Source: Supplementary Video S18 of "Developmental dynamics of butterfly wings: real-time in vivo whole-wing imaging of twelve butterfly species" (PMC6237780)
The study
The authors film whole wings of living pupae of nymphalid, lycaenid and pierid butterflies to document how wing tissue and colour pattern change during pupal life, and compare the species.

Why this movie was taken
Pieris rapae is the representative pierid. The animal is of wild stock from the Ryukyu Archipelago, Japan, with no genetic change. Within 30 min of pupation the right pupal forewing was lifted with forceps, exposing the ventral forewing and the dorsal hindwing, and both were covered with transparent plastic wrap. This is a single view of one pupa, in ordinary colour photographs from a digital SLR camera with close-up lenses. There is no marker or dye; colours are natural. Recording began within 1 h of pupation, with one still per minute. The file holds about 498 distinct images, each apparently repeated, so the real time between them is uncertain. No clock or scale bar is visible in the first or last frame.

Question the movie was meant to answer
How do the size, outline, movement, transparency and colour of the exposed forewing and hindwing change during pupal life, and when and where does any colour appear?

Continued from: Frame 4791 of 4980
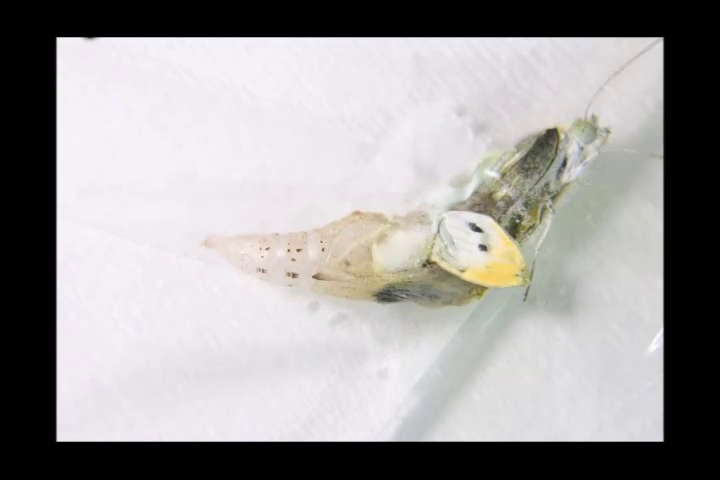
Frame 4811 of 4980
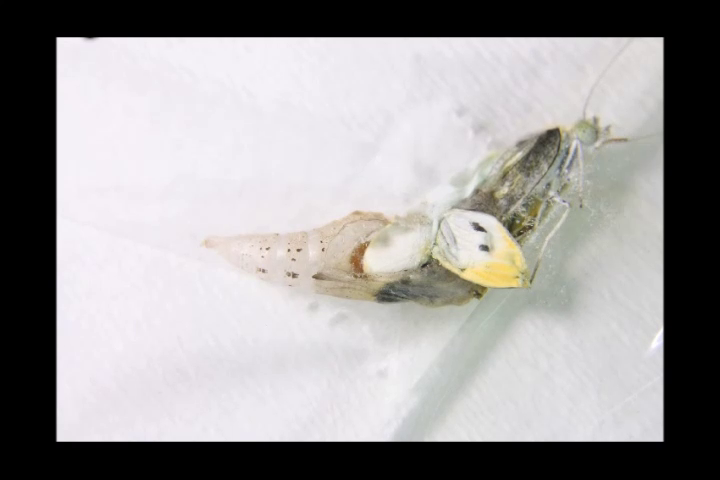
The adult has probably voided meconium, the pupal gut waste that butterflies expel around eclosion. A reddish-brown pool appears inside the emptied shell at the hindwing's distal edge, first as a thin crescent and then as a larger patch that changes little. Its colour fits meconium better than the greenish fluid under the wrap, though the source is hidden and darkened fluid from an injury is possible. If it is meconium, the abdomen's tip probably still lies in or near the shell, as a partial exit would leave it.

The head turns, the antennae shift and the legs spread and bend into new positions, but the body advances little. The animal is probably pulling against wings that remain held.

The hindwing's edge slips slightly back toward the abdomen and becomes rounder, reversing some of its withdrawal. The forewing's tip reaches only slightly farther and its yellow margin looks more folded. Neither wing is clearly inflating; the opposite forewing's dark tip also remains in its case.

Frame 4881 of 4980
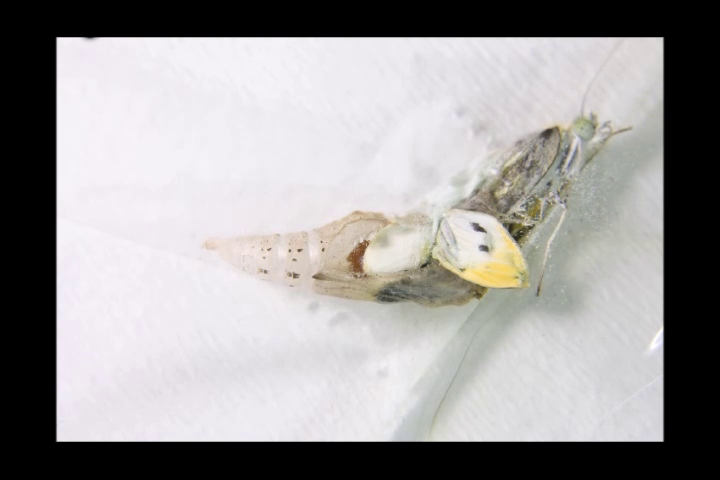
The adult stays trapped partway out and moves in bursts. A foreleg reaches forward, swings down and folds back beneath the head in the first half of the interval, then the legs change little, while the thorax never advances. The muscles and nerves driving the legs clearly work, so resistance from the held wings, the wrap or the old cuticle is the likelier obstacle, though a pause or fatigue may explain the later stillness. More pale particles collect around the legs, probably scales rubbed onto the wrap, and the dark side of the thorax becomes patchier and paler, perhaps by the same abrasion.

The fluid released at eclosion now leaves a mark. A thin dark line appears beneath the wrap, running away from the lifted forewing, and darkens steadily. It is probably the edge of the fluid pool, drying or blackening by phenoloxidase as insect haemolymph does in air; that would mean the animal bled, though its origin is hidden.

Neither exposed wing expands. Freed butterflies normally pump haemolymph into the wings soon after eclosion, before their cuticle stiffens; blood loss and held wings could both prevent this. The red-brown patch remains, slightly darker, and the shell's faint bands do not change.

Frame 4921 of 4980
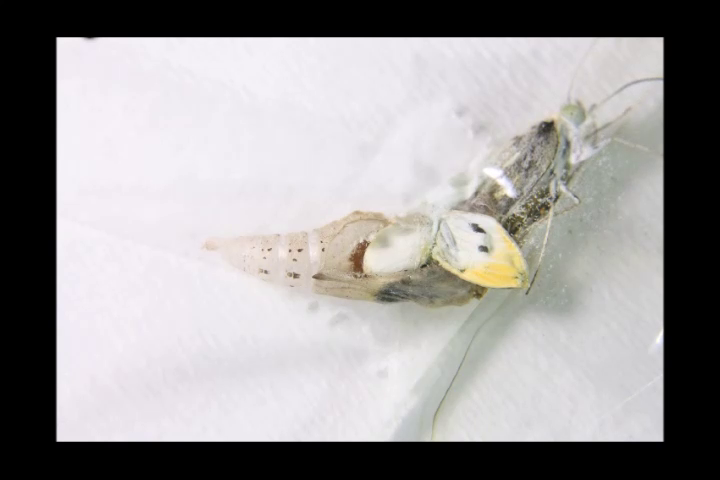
The trapped adult renews its struggle in bouts. A foreleg reaches forward briefly, folds back beneath the head and rests there for several samples, then reaches out again. Last comes a stronger, wider movement: the head and front of the thorax shift dorsally and slightly backward, a dark, slender filament uncoils forward from the front of the head, and the legs farther back rebend. The filament is thicker and darker than the antennae and arises beside the palps, where a small coil lay shortly before, so it is probably the proboscis. Leg and neck or thoracic muscles probably drive the rest, as the legs seek a hold that the smooth wrap may not provide.

The effort still gains no ground. The shell, hindwing and lifted forewing stay put, which keeps mechanical resistance at the wing bases or beneath the wrap as the likelier obstacle, and weakens fatigue as the main explanation. The dark line under the wrap keeps darkening, as a drying or melanising fluid edge would. Neither wing expands and their markings hold, while the red-brown patch stays in place. If the cuticle hardens in this posture, as it normally does after eclosion, the wings will probably remain small.

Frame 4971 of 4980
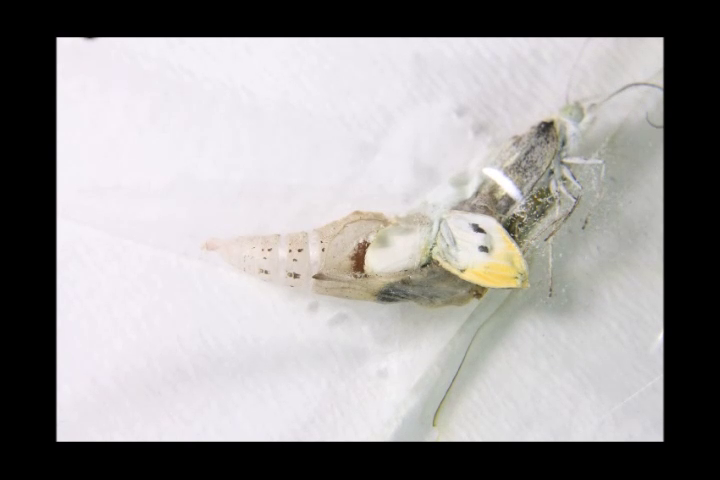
The trapped adult is probably working its new proboscis while its legs keep seeking a hold. The dark filament from the head curves into a loop, straightens, bends into a broad hook and extends again with its tip still curled, which a butterfly antenna is too stiff to do. In other butterflies, the two halves, or galeae, emerge separate and are joined by repeated coiling and uncoiling, driven by muscle and haemolymph pressure with help from saliva. A looped and a straighter filament appear together at one point, perhaps unjoined galeae, although an antenna could be one of them.

A foreleg reaches out, bends down and holds, then the legs are drawn in beneath the thorax late in the interval. Head and leg control therefore persists, but the body gains no ground. The line under the wrap darkens further along its whole length, as expected of a fluid edge that is still drying or melanising. Both wings stay unexpanded with their pattern unchanged, consistent with wings held mechanically rather than an inactive animal, though lost haemolymph could add to the failure.

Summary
A pupal wing is a living epithelial sheet that grows scale cells, makes their pigments late, and whitens when its scales dry. Timing is by frame number because real intervals are uncertain. The abdomen bent very often to about 810 while the cuticle melanised and tanned, then more rarely until emergence. From about 750 to 2400 the hindwing tissue pulsed slightly, independently of the abdomen. Between 1571 and 2831 its blade turned milky, probably as scale cells grew, leaving a clear rim, and the pulses stopped. Forewing yellow, probably mainly pterin in scales, appeared from about 2750 and reached a plateau by about 4050. Melanin spots followed between 4421 and 4501, then hindwing basal dusting by 4651. From about 4636 the hindwing, then the forewing, whitened abruptly until 4671, probably as moulting fluid gave way to air. The shell opened by 4781 and the adult came partly out by 4791, releasing greenish fluid under the wrap whose edge later darkened. Its head, legs and probable proboscis kept moving to 4971, but neither exposed wing expanded, probably because they were mechanically held, perhaps with loss of haemolymph.

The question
The movie answers this largely. Colour is clearest: forewing yellow begins along the basal leading edge, then the tip and outer margin (2750–4050), two black spots follow in its blade (4421–4501), and hindwing basal dusting and white come last (4501–4671). Transparency is also clear: the hindwing clouds from centre and distal blade toward its base (1571–2831), whereas the forewing first tans, then becomes streaked and paler. Size and outline hold almost throughout, but the true tissue margin is hard to separate from cuticle, and no expansion follows eclosion (4791–4971). Movement is mostly abdominal; the hindwing makes small pulses of less than a hundredth of its length, while the forewing shows none above background. Sampling cannot establish a rhythm. One manipulated animal and uncertain timing limit generality.

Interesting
First, the hindwing turned white within a short interval while its fresh basal dusting faded (4636–4671). White may depend on air replacing fluid around pterin already made. I am fairly confident that optics contribute; rewetting dissected wings and measuring pterins before and after whitening would test this.

Second, forewing yellow joined from two patches, spread up the outer margin and levelled off before melanin appeared (2750–4421). A forewing left in place in the same study yellows in corresponding regions before melanin, so staggered pterin synthesis is likelier than fluid pooling in damaged tissue. I am moderately confident; chromatography and microscopy of scales by region would test it.

Third, hindwing opacity spread toward the base, left a sharply bounded clear rim and coincided with the end of the pulses (1571–2831). Similar pulses end as the wing whitens in *Junonia orithya* (PMC3931798). The border may mark the future adult margin, with peripheral tissue dying outside it. Confidence is moderate for the margin and low for death at this time; faster imaging, staged histology and TUNEL staining would test these links.

